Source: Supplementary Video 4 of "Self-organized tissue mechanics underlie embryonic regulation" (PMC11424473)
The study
The authors film the epiblast (a flat disk of tissue) of cultured stage XI quail embryos, cut or otherwise perturb it, and measure tissue motion and gene expression. The margin is the border between embryonic and extraembryonic territories.

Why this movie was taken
It illustrates the bisection procedure. Labelled panels run left to right and are added step by step: confocal imaging of the intact embryo; PIV (particle image velocimetry) analysis on the fly, with the detected margin and anterior-posterior axis in magenta and the planned cut as a red dashed line; UV-laser cut; confocal imaging of the halves; PIV-based quantitative analysis; gene expression after fixation. Live images are greyscale, from transgenic embryos with membrane-bound GFP. Intact embryos are imaged for 1-2 h; halves are fixed early (about 5 h, Gdf1 RNA, rainbow colours) or late (over 10 h, Snai2, a late primitive-streak marker, dark stain). Methods give 6 min between live frames. No clock or scale bar is visible in the frames seen.

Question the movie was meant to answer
How is an epiblast oriented and bisected, and how do tissue motion and gene expression then look in each half?

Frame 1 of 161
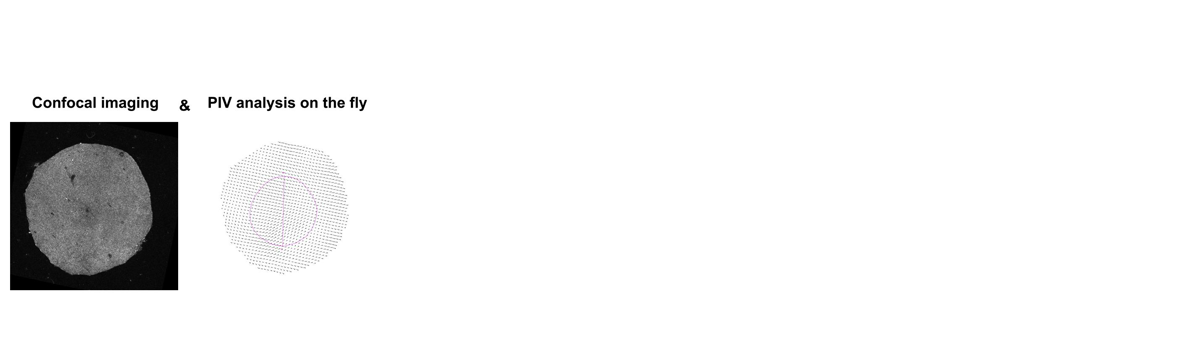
The quail epiblast is a flat epithelial sheet in which a central embryonic territory, the future body, sits inside a ring of extraembryonic tissue that spreads outward over the yolk. The margin separates the two. In other work on avian embryos, the posterior margin expresses Gdf1 and induces the primitive streak, while actomyosin cables in margin cells contract most strongly posteriorly, pulling tissue along the margin and driving two mirror-image swirls. Avian embryos are also known to regulate: an isolated piece, even an anterior one, can form its own axis. Cutting the disk therefore asks whether each half reorganises its motion and Gdf1 expression, and later makes a Snai2-positive streak.

Here the epiblast is still intact. Membrane GFP shows one continuous, nearly round sheet with no cut and no visible streak, as expected at stage XI. The embryonic territory is barely distinguishable by brightness, so anatomy alone gives little clue to posterior. The PIV grid is still essentially regular, meaning no tissue displacement has accumulated yet. The margin, about half the disk's diameter, and a straight axis through it are nevertheless already drawn; they were probably computed from movement over the coming 1–2 h, since a single image contains no motion.

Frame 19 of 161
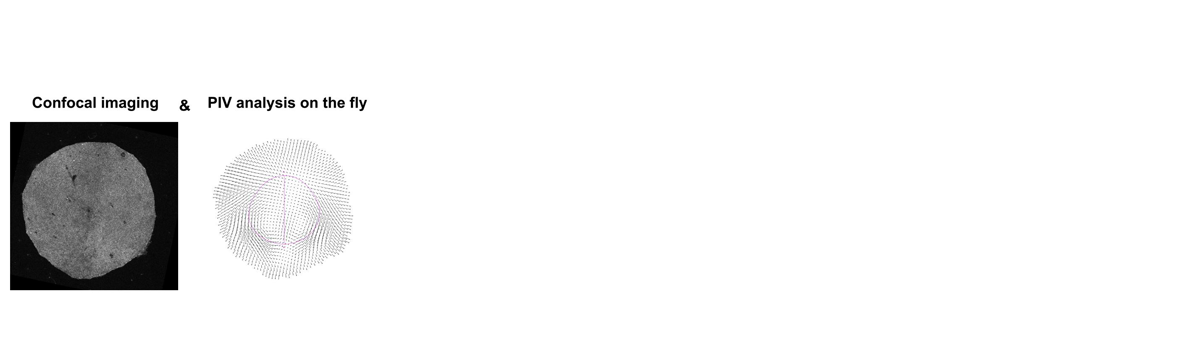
The epiblast is now revealing its polarity through movement. The extraembryonic ring spreads outward, enlarging the sheet's diameter by about 4% (about 8% in area). The margin widens slightly from side to side but hardly lengthens along the axis, so most of the area gained lies outside the embryonic territory. The PIV tracks lengthen progressively. They stay short in the central and anterior embryonic region but become long and curved around one half of the margin, fairly symmetrically on either side of the axis. That marks this end as posterior, before any streak is visible in the membrane-GFP image.

The direction of movement fits the early part of the mirror-image swirls: tissue at the posterolateral margin moves backward and bends inward toward the midline, while the posterior midline inside the margin creeps forward. Contraction along the posterior margin probably pulls it there, although myosin and tension are not imaged here. Outward spreading alone would give roughly radial tracks, so it cannot explain the bending concentrated posteriorly. About 1.8 h would have passed if each movie frame is one 6-min live frame, enough to orient the coming cut by tissue flow.

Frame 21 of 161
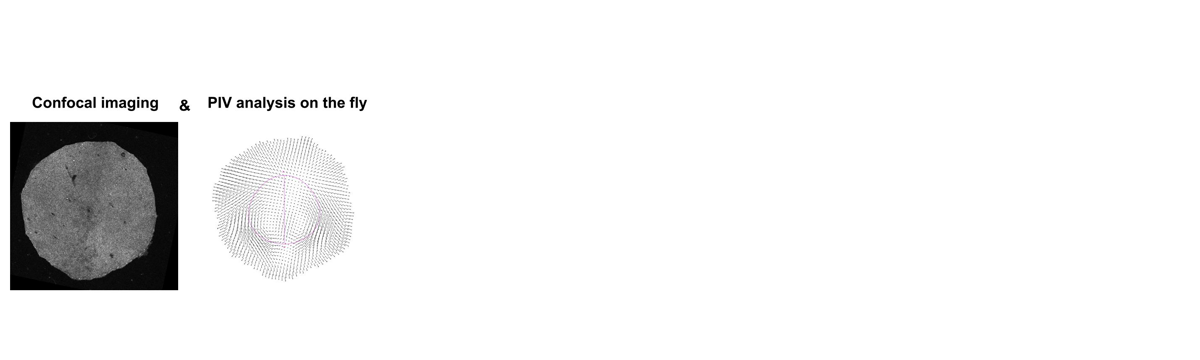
The epiblast keeps flowing in the pattern it had already established. Over these two frames, about 12 min at the live rate, its outer edge advances only slightly, and the PIV tracks lengthen a little without changing direction. They remain longest and most curved on both sides of the posterior margin, and short in the central and anterior embryonic territory.

This persistence suggests sustained forces rather than a brief twitch or whole-embryo drift, which would shift all regions alike. In other work on avian embryos, cell division and rearrangement keep the epithelium fluid enough to yield to slow margin contraction; neither is resolved here. The sheet is still uncut and shows no streak, so the polarity is still visible only as movement.

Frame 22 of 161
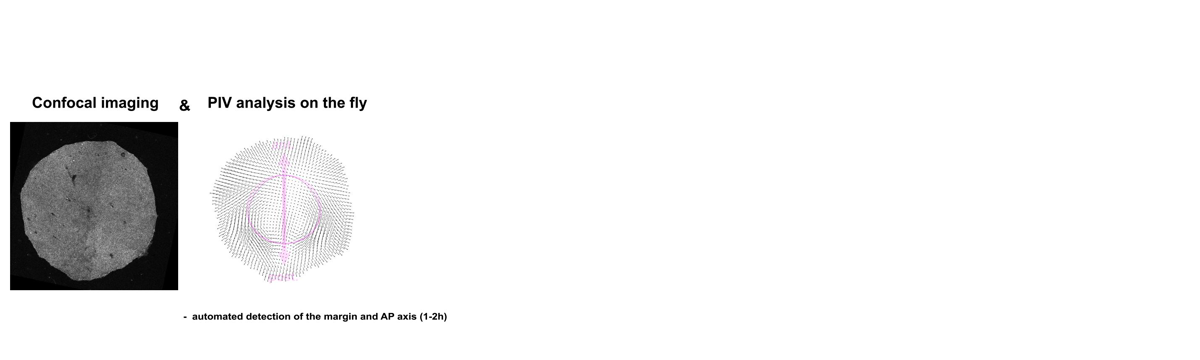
The epiblast itself does not visibly change in this interval: the membrane-GFP sheet is still intact and streakless, and the PIV tracks keep the same pattern. What is new is the readout of its polarity. The margin and anterior-posterior axis are now emphasised, with faint end labels that appear to mark the strongly flowing side as posterior, in agreement with the earlier reading.

That the axis can be found automatically after 1–2 h shows how much positional information the flow carries. Tissue outside the margin spreads outward, while the embryonic territory inside moves little except near its posterior border, so the margin is a mechanical boundary as well as a fate boundary. The axis follows the line about which the two posterolateral flows mirror each other. Movement probably reflects an underlying graded contractility and posterior Gdf1 signalling, as known from other work, but neither is measured here.

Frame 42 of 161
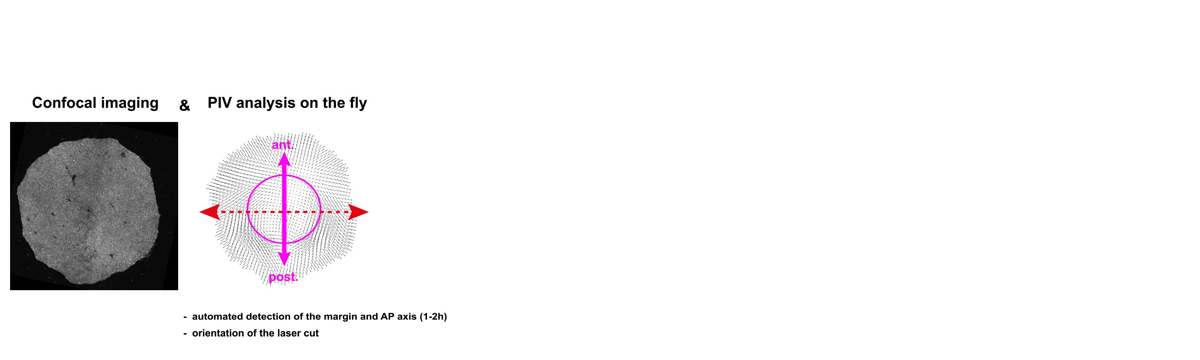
The epiblast first spreads faster than before: over only six frames its diameter grows by about 4% and its area by about 8%, as much as over the first eighteen, while the posterior flow keeps its pattern. Extraembryonic epiboly is therefore speeding up. The sheet then stays identical while the cut is drawn, so this pause is a held image and says nothing about the flow stopping. The sheet remains intact and streakless. The end labels, now legible, confirm that the strongly flowing side is posterior.

The planned cut crosses the whole disk at right angles to the axis, through the middle of the embryonic territory. It would sever the margin at two lateral points, leaving each half an arc of margin with embryonic and extraembryonic tissue on either side. Most of the long, curved tracks lie on the posterior side, so that half should keep the active flow region, and probably the Gdf1 source known from other work. The anterior half would lose mechanical continuity with it as well as any signal spreading through the sheet. A new axis there would therefore have to come from its own, so far quiet, margin.

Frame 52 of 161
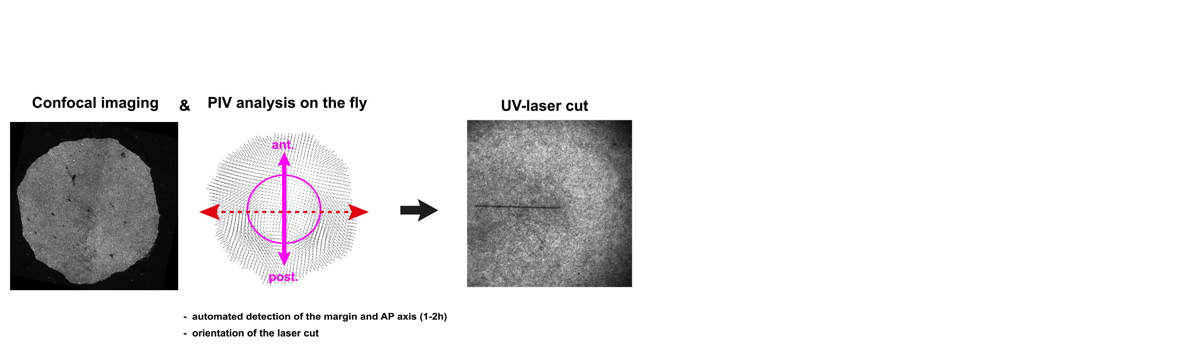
The epiblast is now being severed. The UV laser destroys cells and their junctions along a narrow line, which appears as a thin, straight dark gap in the membrane-GFP sheet, parallel to the planned cut. The gap ends within tissue at both ends; the embryo's edge lies out of view, and intact sheet still fills the field beyond the advancing tip. The two halves therefore remain joined, and forces can still pass around the tips.

The gap is slit-like, and its lips have not visibly drawn apart. An epithelium under strong tension across the cut would be expected to recoil and gape, so tension along the anterior-posterior axis here may be modest. It may also simply be too early, or the cut not yet full depth; a dark line alone could partly be bleaching. The surrounding tissue looks undisturbed, so damage seems confined to a narrow strip. That matters, because any later change in a half could then be attributed to separation rather than to widespread injury.

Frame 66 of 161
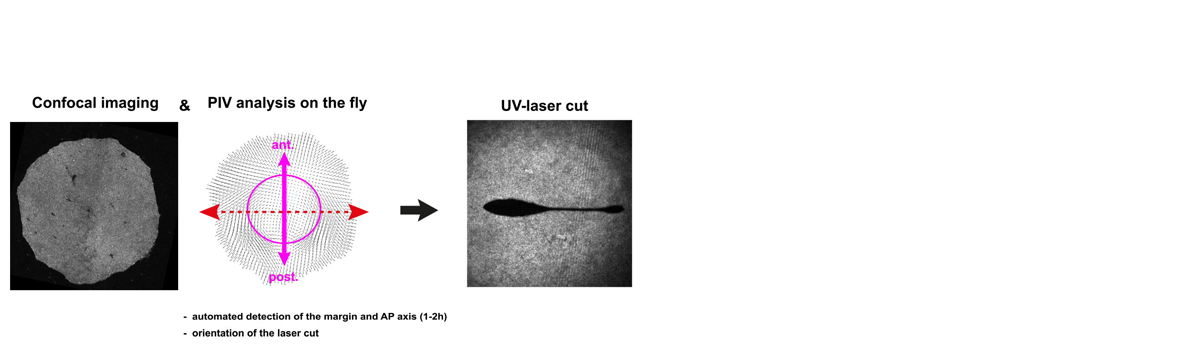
The epiblast is now pulling itself open along the wound. The slit first lengthens across most of the imaged tissue while still narrow, then its lips separate: a bulge forms near the first-cut end, spreads to that tip and grows into a broad lens. The other tip widens less, and the middle stays slit-like. Widening slows toward the end, as expected when stored tension relaxes. So the sheet was under tension along the anterior-posterior axis, and the earlier narrow slit probably reflected early or shallow cutting rather than low tension.

A uniformly stretched sheet would gape most at the middle of a slit. Gaping near the ends suggests higher tension laterally, where the contractile margin known from other work runs roughly across the cut and the outer tissue is pulled by spreading. Uneven cutting depth or residual tissue bridges could also explain it, especially given the difference between the ends. Both tips still lie in tissue, so separation is not yet shown to be complete.

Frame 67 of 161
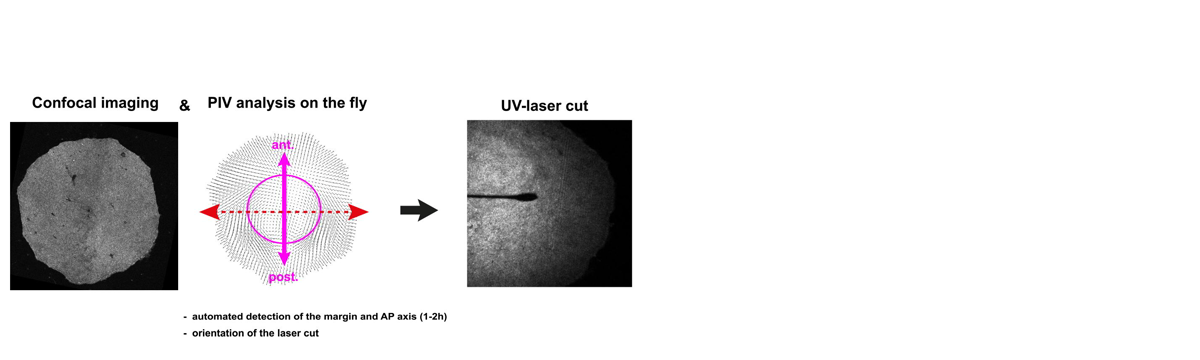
The epiblast is still one connected sheet, and the wound has not visibly opened further. The field has been moved sideways to the lateral edge of the embryo, so the shift is not tissue motion. It shows the less-widened tip ending well inside the sheet, with a broad band of intact, dimmer tissue, probably extraembryonic, between it and the free edge. That bridge still joins the anterior and posterior halves and can carry force around the tip, which may be why the slit stays narrow behind it.

The wound is roughly half as long as the embryo is wide, if the unseen side is similar, so it probably spans about the embryonic territory and its ends lie near the margin. This modestly strengthens the idea that the end bulges reflect tension along the margin, although uneven cutting remains possible. Full isolation requires cutting through the extraembryonic ring, probably the reason for repositioning.

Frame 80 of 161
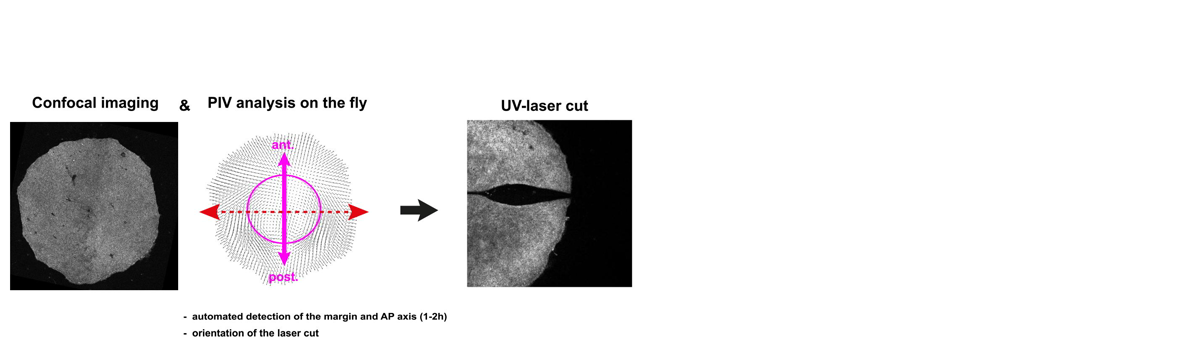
The epiblast's extraembryonic ring is now severed on this side, and releasing it lets the wound open. A thin cut first runs from the old tip out to the free edge. The lips then part quickly into a lens nearly three times as wide as the former bulge, before slowing. On this side opening resumed only after the bridge was cut, which supports the earlier idea that it carried force between the halves.

The gap is widest near the former tip, tapers outward, and stays pinched at the embryo's rim even though the cut line reaches it. In other work, only the cells at the chick blastoderm's edge adhere to the vitelline membrane, and their outward crawling holds the sheet under tension (PMC9490332). They probably anchor both lips here while the unattached tissue inside retracts; a thin uncut bridge at the rim could look similar. The central slit remains narrow, consistent with lower tension in the embryonic territory, or with residual attachments. The opposite side is out of view, so complete separation is still unproven.

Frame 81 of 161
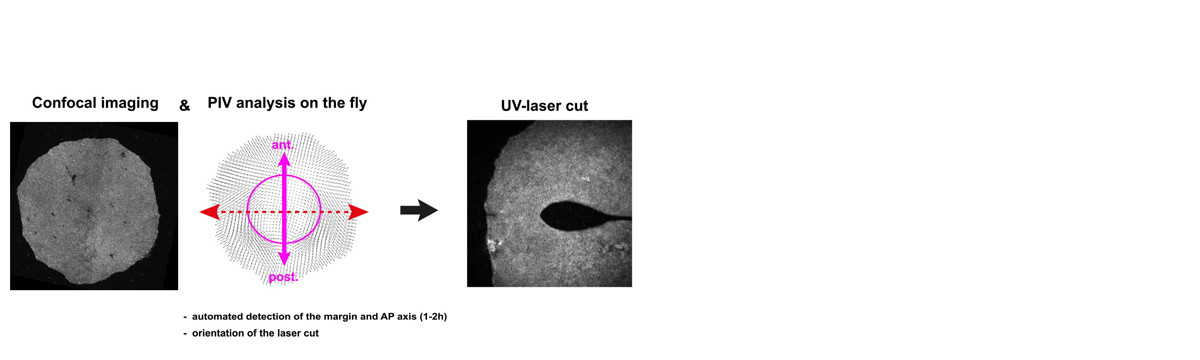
The epiblast's two halves are still joined on the opposite side, where the field has now been moved; the abrupt change of view is not tissue movement. Here the wound ends in a wide, rounded lobe, and a broad band of intact extraembryonic tissue separates it from the free edge. The lobe is about two-thirds wider than when last in view, with tissue on either side displaced apart. The ring on the far side was cut in between, so that release probably let the halves draw apart here too, although slow continued recoil could contribute.

The tip has not advanced through the tissue while the lobe widened, so the sheet retracted without tearing onward; cell junctions in the bridge probably bear the load, helped by cell rearrangement. This lobe gapes despite an intact bridge, so a bridge alone cannot explain why the other tip stayed narrow, as I suggested earlier; uneven cutting or residual attachments probably contributed.

A short, thin dark line at the rim, level with the wound, is probably the start of the final cut. It has not gaped, consistent with a shallow cut or firm edge anchorage.

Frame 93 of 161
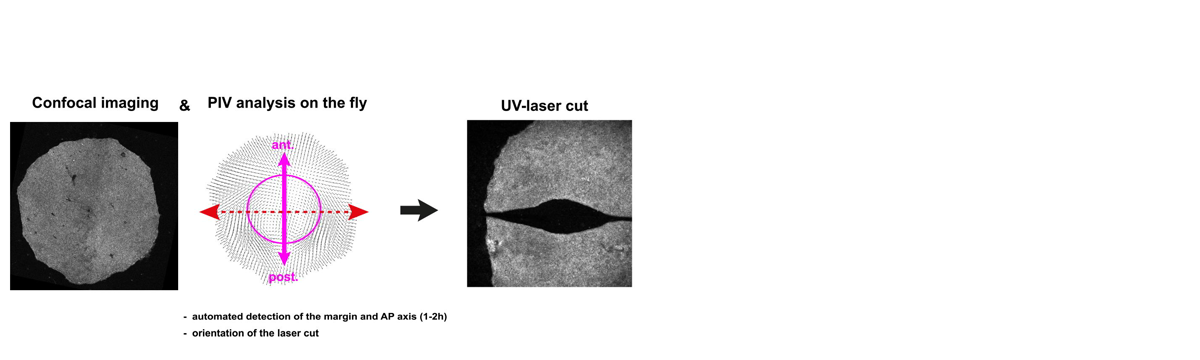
The epiblast's last visible bridge is now cut, and the extraembryonic ring relaxes on this side too. The cut joins the rounded lobe to the rim, confirming that the short line there was its start. The new lips then part gradually, first next to the lobe and then outward, turning the slit into a tapering wedge that is still opening when the sequence ends. The old lobe widens only slightly, so much of its tension had probably been released already. Cutting the ring opens about the same wound area on both sides, so the extraembryonic ring was probably under similar tension left and right, even though the first-stage lobes were so unequal.

Both lips again stay pinched at the rim, which does not visibly pull inward. This repetition makes anchorage by edge cells to the vitelline membrane more likely than a chance uncut bridge, though a thin one cannot be excluded. Such anchorage would keep each half spread rather than letting it curl or collapse.

Anterior and posterior halves now appear separated, so sheet-borne forces and cell-to-cell signals should no longer cross, provided the out-of-view centre is also cut through.

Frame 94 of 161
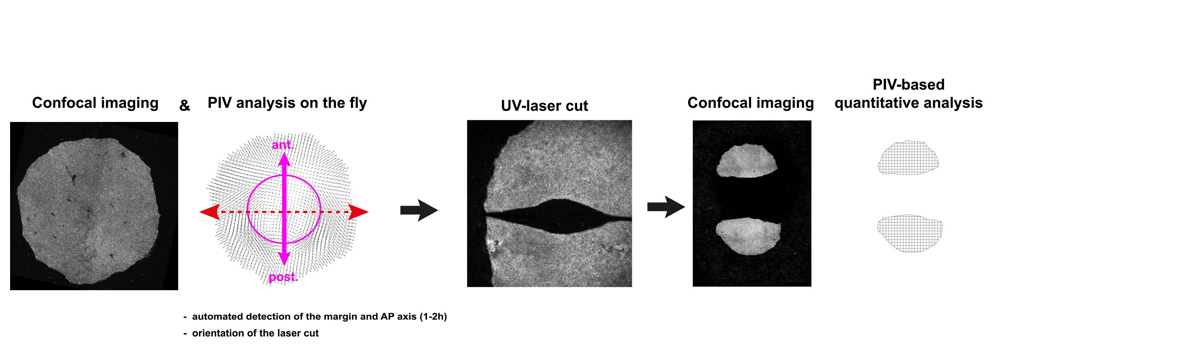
The epiblast now exists as two fully isolated fragments, a wide tissue-free space lying between them even at the centre and the rims. That settles my doubt about the out-of-view middle: neither tension nor cell-to-cell signals can cross through the sheet. The gap is about as wide as each fragment is tall, far more than the lips had recoiled, so the halves were probably moved apart between recordings. If this is the same embryo, the rim anchorage I inferred was therefore only temporary.

If orientation was kept, the upper fragment is anterior and the lower posterior. Both stay spread as near half-disks, so neither has collapsed. Their cut edges bow outward near the midline, consistent with the stronger lateral retraction seen during cutting, although early wound contraction could contribute.

The PIV grids are freshly reset and regular, so no motion has been recorded yet. Membrane GFP shows no streak in either half. The posterior half presumably keeps the active flow region; whether the anterior half can start its own is still open.

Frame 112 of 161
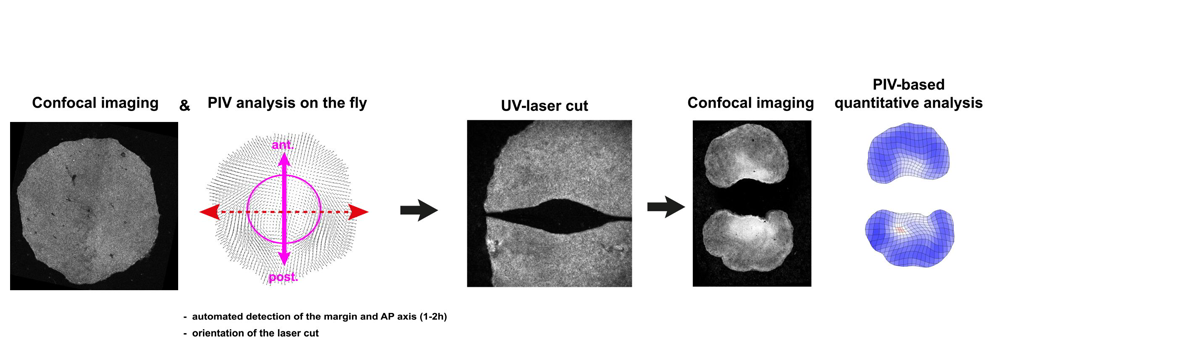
Both isolated halves are growing outward again, and their extraembryonic tissue does nearly all of it. Each fragment reaches about 2.4 times its starting area in some 1.8 h (if frames are 6 min apart), its outer rim advancing steadily, while the middle of the cut edge hardly moves. Lateral extraembryonic tissue also spreads into the gap and overtakes the embryonic cut edge, so that edge, which bowed outward before, becomes concave in the anterior half and notched in the posterior. Rim cells have probably resumed crawling on the vitelline membrane, thinning the tissue behind them.

The PIV grid cells enlarge most where shading deepens, so the shading probably reports area expansion. The embryonic territory beside the cut stays brighter in membrane GFP and nearly unshaded, so the two tissues keep their distinct mechanics without the other half.

The halves then diverge: a small patch of opposite shading, with crowded grid lines, appears off-midline within the posterior embryonic territory. It probably marks local contraction, perhaps early streak-related convergence, although a response to the nearby wound is possible. The anterior half shows no equivalent yet.

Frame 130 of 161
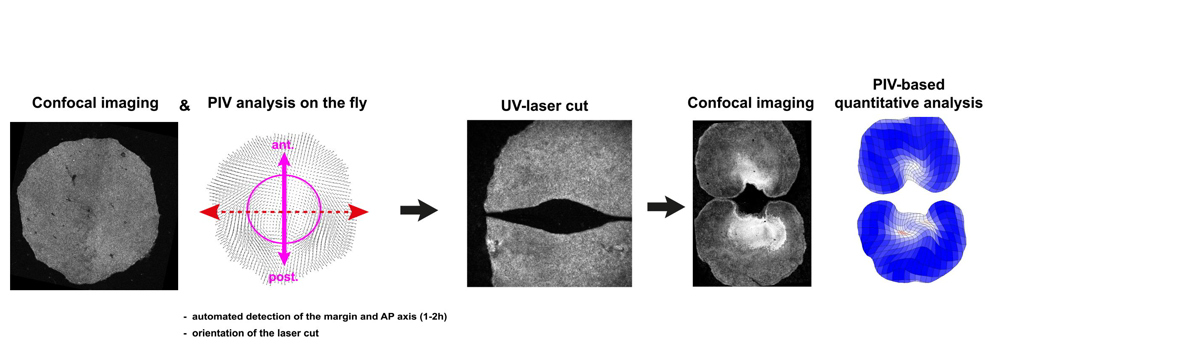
Extraembryonic spreading still dominates both halves. Their outer rims keep advancing past the field limits, PIV area expansion deepens across the outer tissue, and the lateral flanks curl around the cut. By the end the two halves touch, or nearly touch, on one side. Whether junctions have formed is not resolved, but if they have, the isolation I described no longer holds at that point, although only extraembryonic tissue meets there.

The embryonic territories resist this stretch, staying bright in membrane GFP and weakly expanded. The embryonic cut edges hardly advance, leaving a recess between the flanks that narrows most in the anterior half. Lateral wrapping probably does this, perhaps helped by contraction of the wound edge.

The posterior half reshapes its embryonic territory. A narrow, darker groove appears, running away from the cut edge a little to one side of the territory's middle, and beyond it the border sharpens into a bright, one-sided crescent, probably where cells pack or thicken near the margin. The first contracting patch lies away from both, stays small and does not elongate, which weakens my suggestion that it is streak-related. A second, fainter contraction emerges beside the groove near the end. The groove could be an early streak, a fold from the converging flanks or a wound response. The anterior half shows no clear contracting patch, and neither half has an unmistakable streak.

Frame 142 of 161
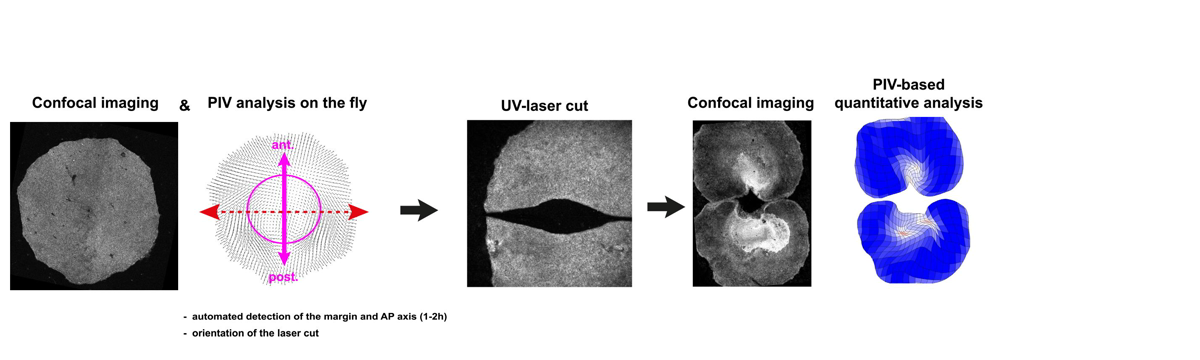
The two halves' extraembryonic flanks press together along a lengthening front on one side and come to meet, or nearly so, on the other, leaving a shrinking, diamond-shaped hole bounded largely by embryonic cut edges. Rim outlines persist along the contact, so the sheets probably abut or overlap rather than having fused. Any exchange there would be late and through extraembryonic tissue.

Within each half, the embryonic territory changes shape. In the anterior half, the bright region narrows into a strip pointing away from the cut, probably squeezed by the converging flanks; a clear contracting patch is still missing, so I would not call it a streak. In the posterior half, the second contraction beside the groove strengthens until it rivals the first patch in size, and the groove between the territory's centre and the bright crescent stays distinct. This partly revives streak-related convergence, though folding or wound-edge contraction could do the same.

If frames are 6 min apart, the halves have been followed for nearly 5 h, about the stage of the early Gdf1 fixation.

